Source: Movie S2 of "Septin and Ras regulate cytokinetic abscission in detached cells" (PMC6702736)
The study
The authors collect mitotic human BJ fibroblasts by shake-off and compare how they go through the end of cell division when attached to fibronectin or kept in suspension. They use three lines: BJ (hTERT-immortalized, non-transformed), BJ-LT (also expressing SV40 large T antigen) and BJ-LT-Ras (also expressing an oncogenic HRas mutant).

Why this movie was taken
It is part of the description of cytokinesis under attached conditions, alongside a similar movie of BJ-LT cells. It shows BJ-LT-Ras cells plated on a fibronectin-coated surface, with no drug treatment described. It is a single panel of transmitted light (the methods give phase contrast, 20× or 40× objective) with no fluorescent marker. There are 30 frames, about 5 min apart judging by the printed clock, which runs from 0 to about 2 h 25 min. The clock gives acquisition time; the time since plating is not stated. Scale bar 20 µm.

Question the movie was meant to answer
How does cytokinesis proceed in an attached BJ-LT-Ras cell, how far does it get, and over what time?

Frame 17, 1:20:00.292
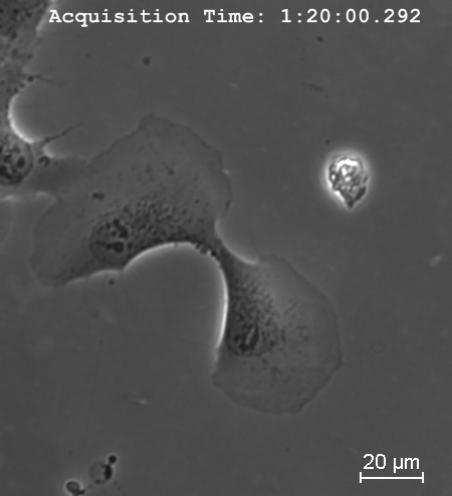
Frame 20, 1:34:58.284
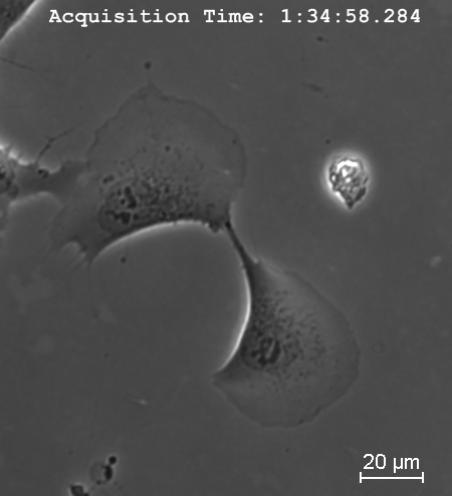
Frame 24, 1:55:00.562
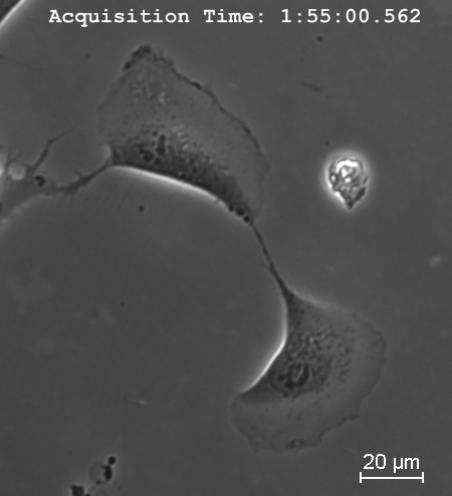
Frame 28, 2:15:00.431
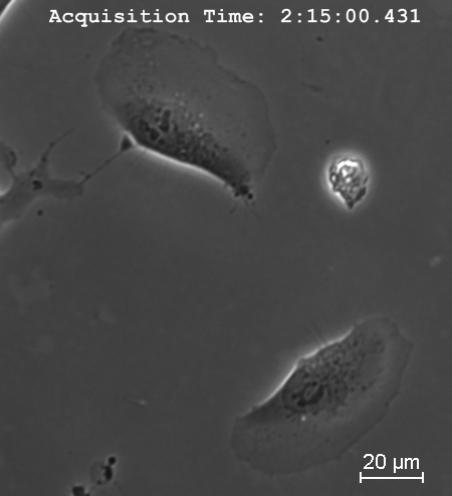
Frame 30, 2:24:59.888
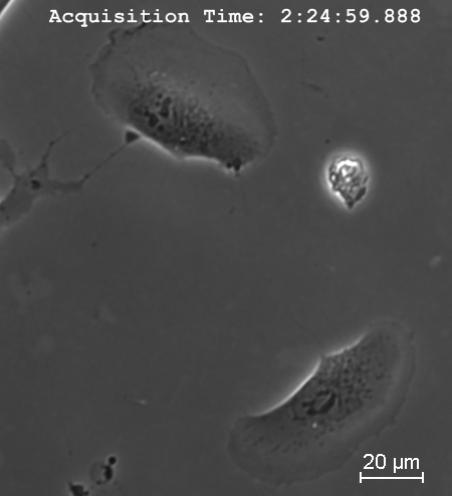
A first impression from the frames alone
Link thins on one side of the dot, then survives a large stretch as a thread before disappearing. Seen: from about 1:55 to 2:05 the link has two parts, a very thin segment beginning at the dark dot and a thicker tail belonging to the second daughter, with a step or small swelling between them. By 2:10 the tail has been taken back and one faint, straight thread spans the gap (about 41 µm in the notes). By 2:15 no thread is visible. Known: abscission usually acts beside the midbody, often on one side first, and membrane tethers can be drawn out very thin. Inference: the thick-to-thin step may mark loss of the bridge's microtubule or cytoplasmic core on one side of the midbody before 2:05. The final thread would then be a membrane tether, and functional separation could precede the visible break by 10 min or more. Simple mechanical drawing of a continuous bridge is the main alternative.

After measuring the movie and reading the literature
Dividing cells trail a hair-thin thread before parting
As two newly divided human cells crawl apart, the link between them becomes faint next to a dark dot and is drawn out as a thread before it disappears; whether the cells had already been cut from each other by then cannot be told from this movie.

At the end of division two daughter cells stay joined by a bridge with a dense midbody in it. The first reader proposed that in this attached BJ-LT-Ras pair the bridge empties on one side of the dot and leaves a membrane thread that breaks later. The tests this needs, labelled microtubules, membrane or cytoplasmic exchange, do not exist in these movies, so the mechanism is untested.

The sequence itself is there, in the one division filmed. A dark dot appears in the cleft at frames 10/11 and ends on the first daughter. The link is nearly uniform in frame 22 and two-part in frames 24-26: faint for 19-24 µm from the dot, then a darker tail. In frame 27 a continuous thread of 4-5 grey levels spans most of 46 µm; in frames 28-30 none is found, although a planted thread half as deep is detected. Apparent width is set by the optics, so what is measured is loss of phase contrast: six-fold per unit length while the link lengthens 2.6-fold. That hints at loss of contents but does not prove it.

A faint drawn-out thread is seen in 3 of 3 attached divisions: this one, Movie S1 and Movie S9. In S1 it is detected along its whole length from 2:20 to 2:50 and again at 3:05. 'One side of the dot' fares worse. In this movie the other flank cannot be seen. In S1, the only pair with both arms visible, the arms are alike within 2.8 µm of the dot (right 5.9-16.1, left 5.1-14.1, frames 25-28) and in frame 24 the left is the fainter; the left is darker only further out, where it joins the cell.

I therefore put loss of the bridge's contents before the visible break at 0.5, and drawing of a continuous bridge until traction breaks it at 0.4. The second daughter's edge is pulled to a point at 2:10 and flat at 2:15, as expected if the thread bore load. Movie S8 is a caution: a fine thread also spans daughters that the paper considers already separated, so a thread does not show a working bridge.

The paper shows the movie as ingression to abscission and does not describe step or thread. Its Figs S2 and S3 could not be opened. The general principle is published: in HeLa the microtubule cut precedes the phase-contrast membrane cut in each cell (PMC10908825). What remains is a modest fibroblast example and a reminder that visible separation may be a late marker of abscission.

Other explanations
1. Mechanical drawing of a continuous bridge, broken by traction; the step is necking or tail retraction. About 0.4. For: link lengthens 16 to 46 µm; second daughter's edge is pulled to a point in frame 27 and flat in 28; traction rupture is known in fibroblasts (PMC5823655; PMC9730121); S1 arms are alike near the dot. Against: abrupt step, six-fold loss of signal; neither decisive. It can act together with the main explanation as the final break.
2. Severing already complete and the thread a retraction fibre or adhesive strand. About 0.08. For: S8 thread between daughters the paper holds to be separated; S1 thread is kinked late, as if anchored. Against: continuous with dot and tail, straight in frame 27.
3. Imaging artefact. About 0.02. Frame 28 is darker, but the planted-thread test works; thinning builds over five frames and repeats.
4. The dot is a granule, not the midbody: about 0.15, independent of the above. Granules lie beside it; against this is its place in the cleft from frames 10/11 and the like dot in S1.

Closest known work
PMC10908825 (passages opened), nearest: HeLa; microtubule cut mean 90 min after furrow ingression, membrane cut 185 min later by phase contrast, microtubule cut first in each cell. Same: visible break as a late event. Differs: labelled HeLa; here unlabelled transformed fibroblasts, microtubules unseen. Left as new: only the phase-contrast description of a thread drawn to tens of µm, in 3 cells pairs; I cannot exclude older phase-contrast descriptions.
PMC9730121 (opened): review; thinning bridge under tension, one-sided ESCRT-III and microtubule severing, possible traction rupture; cites Mullins & Biesele 1977 and Burton & Taylor 1997, not opened.
PMC5823655 (opened): same group; BJ bridges without midbody stretched to rupture after re-plating. Differs: after suspension.
PMC7142149 (opened): primary mouse fibroblasts divide without Cep55/ESCRT-III; supports the traction rival.
PMC6174351 (search opening only): one-sided cut leaves the midbody with the opposite daughter.

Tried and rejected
- FWHM as thinning measure: diffraction-limited and nearly flat.
- Scripted tracking of the S1 dot failed after the field shift at frame 29; later positions read by eye.
- First S1 arm comparison (left near 10.6 and 7.0 in frames 23-24, 12.6-14.5 in 25-28; right near 7.8-9.0 except 9.6 in 28) was confounded by halo. Repeated at matched distances with local flanks and a null direction (null mostly below 4.5): arms alike within 2.8 µm, so the claim of one-sided emptying beside the dot in S1 is withdrawn.
- S1 thread lasting to frame 38 by eye: the line test exceeds its null in all three thirds in frames 29-35 and 38, but the middle third fails in 36, 37 and 39.
- Constant-volume even stretch: predicts less loss than seen, not decisive.
- BJ-LT against BJ-LT-Ras thread lifetime: too few cells.

